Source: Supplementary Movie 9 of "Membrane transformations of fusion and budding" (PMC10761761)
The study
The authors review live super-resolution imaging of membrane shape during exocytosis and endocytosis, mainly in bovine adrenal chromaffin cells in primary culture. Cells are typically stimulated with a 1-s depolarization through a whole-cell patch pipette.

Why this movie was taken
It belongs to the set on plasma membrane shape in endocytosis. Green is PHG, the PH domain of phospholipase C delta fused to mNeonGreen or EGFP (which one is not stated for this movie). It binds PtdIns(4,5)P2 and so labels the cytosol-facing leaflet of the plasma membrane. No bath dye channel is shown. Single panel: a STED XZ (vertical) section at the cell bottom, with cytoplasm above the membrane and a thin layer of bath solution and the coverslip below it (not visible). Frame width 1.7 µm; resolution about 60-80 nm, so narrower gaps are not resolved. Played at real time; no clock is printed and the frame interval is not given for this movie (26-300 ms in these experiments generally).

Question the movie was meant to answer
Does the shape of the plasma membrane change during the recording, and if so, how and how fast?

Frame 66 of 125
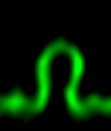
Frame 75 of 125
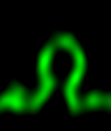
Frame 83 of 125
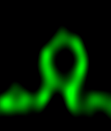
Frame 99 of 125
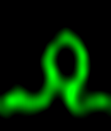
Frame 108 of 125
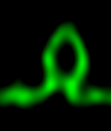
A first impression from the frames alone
A PHG floor crosses the neck while its walls are still well apart. Seen: a bridge appears from about frames 75-78 and strengthens while the flank midlines are still roughly 0.3 µm apart, well beyond the stated 60-80 nm resolution. A bath-facing cleft stays open beneath it. Inference: membrane is probably closing in from in front of or behind the section, so the neck may be a slit or an off-plane constriction rather than a round ring. A dynamin helix is usually pictured around a near-circular neck, so a wide slit stage would need another squeezing mechanism first. It also means that a section showing no visible pore can overestimate closure.

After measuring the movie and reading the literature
Membrane signal crosses a still-wide pit neck
In one recorded membrane pit, a membrane signal spans the neck while the side walls still look about 0.36 µm apart, most likely because membrane in front of or behind the imaged slice has come close, but one slice cannot tell a slit from a round neck cut off-centre.

The third dimension of this neck was never imaged, and the effect did not repeat in the three other movies with a neck, so everything below rests on one event.

As the pit turns from Λ to Ω, membrane signal fills its neck before the side walls meet. None crosses until about frame 74, when the walls are about 400 nm apart; by frames 82-90 the bridge is about half as bright as the walls, which still look about 360-375 nm apart. That much is seen.

The appeal to 60-80 nm resolution is too generous. A single wall here is about 155-180 nm wide at half height and about a tenth of the signal is clipped. Overlap of the walls may therefore explain half of the earliest bridge and most of it after frame 91. It does not explain frames 79-90: at 86-90 the bridge is 103 grey levels where overlap predicts 17. At matched spacing of about 370 nm the bridge rises from 0.22 to 0.54 of the walls, 6 against 7 frames.

So membrane outside the plane probably moved in. In a three-dimensional model a round neck cut through its centre fits frame 75 and fails later; a round neck cut 140 nm off its axis, or an ellipse short along Y, fits much better. One plane cannot separate them. Several measurements weaken this. Very broad out-of-plane blur, with a body elongated along Y, nearly rescues the centred round neck at frame 83, although no single setting fits all five frames. The similar bridge in Movie 13 turns out to be mostly wall overlap, and the overlap test fails its own control in Movie 10.

Dye argues against a sealed floor. The source panel that appears to show this event keeps bright dye in the body after the neck is spanned, whereas in Movie 10, with real closure, body dye falls to zero.

The authors already say that an unseen pore can be open, and use dye to prove it. They equate an unseen pore with one under 60 nm; this event suggests the section can also lose a pore because of where it cuts. Recordings fix Y near the cell centre, not at each pit. Dynamin surrounded 65 of 67 pores in their Y-stacks, and I found no slit neck in print, though I could not read the 2021 Neuron original. No cause was tested here. The reader's argument that dynamin needs another squeezing mechanism first does not follow, because an off-axis cut of a round neck removes the need. A fast Y-stack or XY scan of the same neck would decide.

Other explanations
1. Round neck, section off its axis (0.40). For: fits above; fixed Y; lopsided neck. Against: needs about 100 nm relative shift or narrowing between frames 75 and 83; frames 90-105 fit only moderately (5.5-7.7 at sigma <=70).
2. Slit or ellipse, short along Y (0.25). For: best late-frame fits. Against: nothing independent; needs a changing axis ratio.
3. Blur of a round, on-axis neck, including a STED pedestal or deconvolution effect (0.22). For: blur in the plane is already twice nominal; onset fits; extreme blur with an elongated body reaches chi2 3.0-5.3 at frame 83; Movie 13's similar bridge is mostly overlap. Against: no single optics fits all five frames (best total chi2 49.8, with frame 75 at 24.2, or 50.5 with 8.1, 5.3, 13.8, 15.4, 7.9); frames 90 and 96 stay at >=6.7 and >=10.4; matched-spacing jump.
4. Another labelled fold crossing the neck (0.08). For: diagonal strand late. Against: bridge stays at the saddle rows 79-90.
5. Full closure (0.05). Against: the published panel, apparently of this event, keeps bright dye in the body; Movie 10 on closure loses body dye, 131 to 0 over frames 29-49. Bath dye for this movie itself is not available.

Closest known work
PMC9237132 (opened), nearest: same cells, label and fixed-Y XZ STED; resolution about 60 nm in X/Y and 150-200 nm in Z; a pore not visible (<60 nm) can still be open to dye; Y-stacks show dynamin around 65 of 67 pores; axisymmetric model; says tip protrusions may be missed off the fixed Y-plane. Same: an unseen pore is not a closed pore. What is left as new: one event in which the bridge grows at nearly constant wall spacing, so a non-visible pore need not mean in-plane walls within 60 nm.
PMC11166961 (opened): same lab; fixed-Y imaging improves time resolution but lowers the chance of catching Ω-profiles; XY STED shows pores of different sizes surrounded by clathrin; no slit pore in passages read.
PMC10761761 (source, opened). The 2021 Neuron paper, origin of the movie, was searched for and not found in the open set, so it was not read. Searches for slit or elliptical necks gave no matching report.

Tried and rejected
Two-wall overlap alone: rejected for frames 79-90, not at onset, and accounts for most of the bridge after 91. Mirrored-profile version dropped because it ignored the black clipping. Bridge as a fixed function of spacing: rejected in this movie. Movie 13 as a repeat of the excess: withdrawn. Movie 10 as a test of excess: failed its own control. Saturation and splices: not responsible. Full closure: disfavoured. Calling it a slit: not separable.

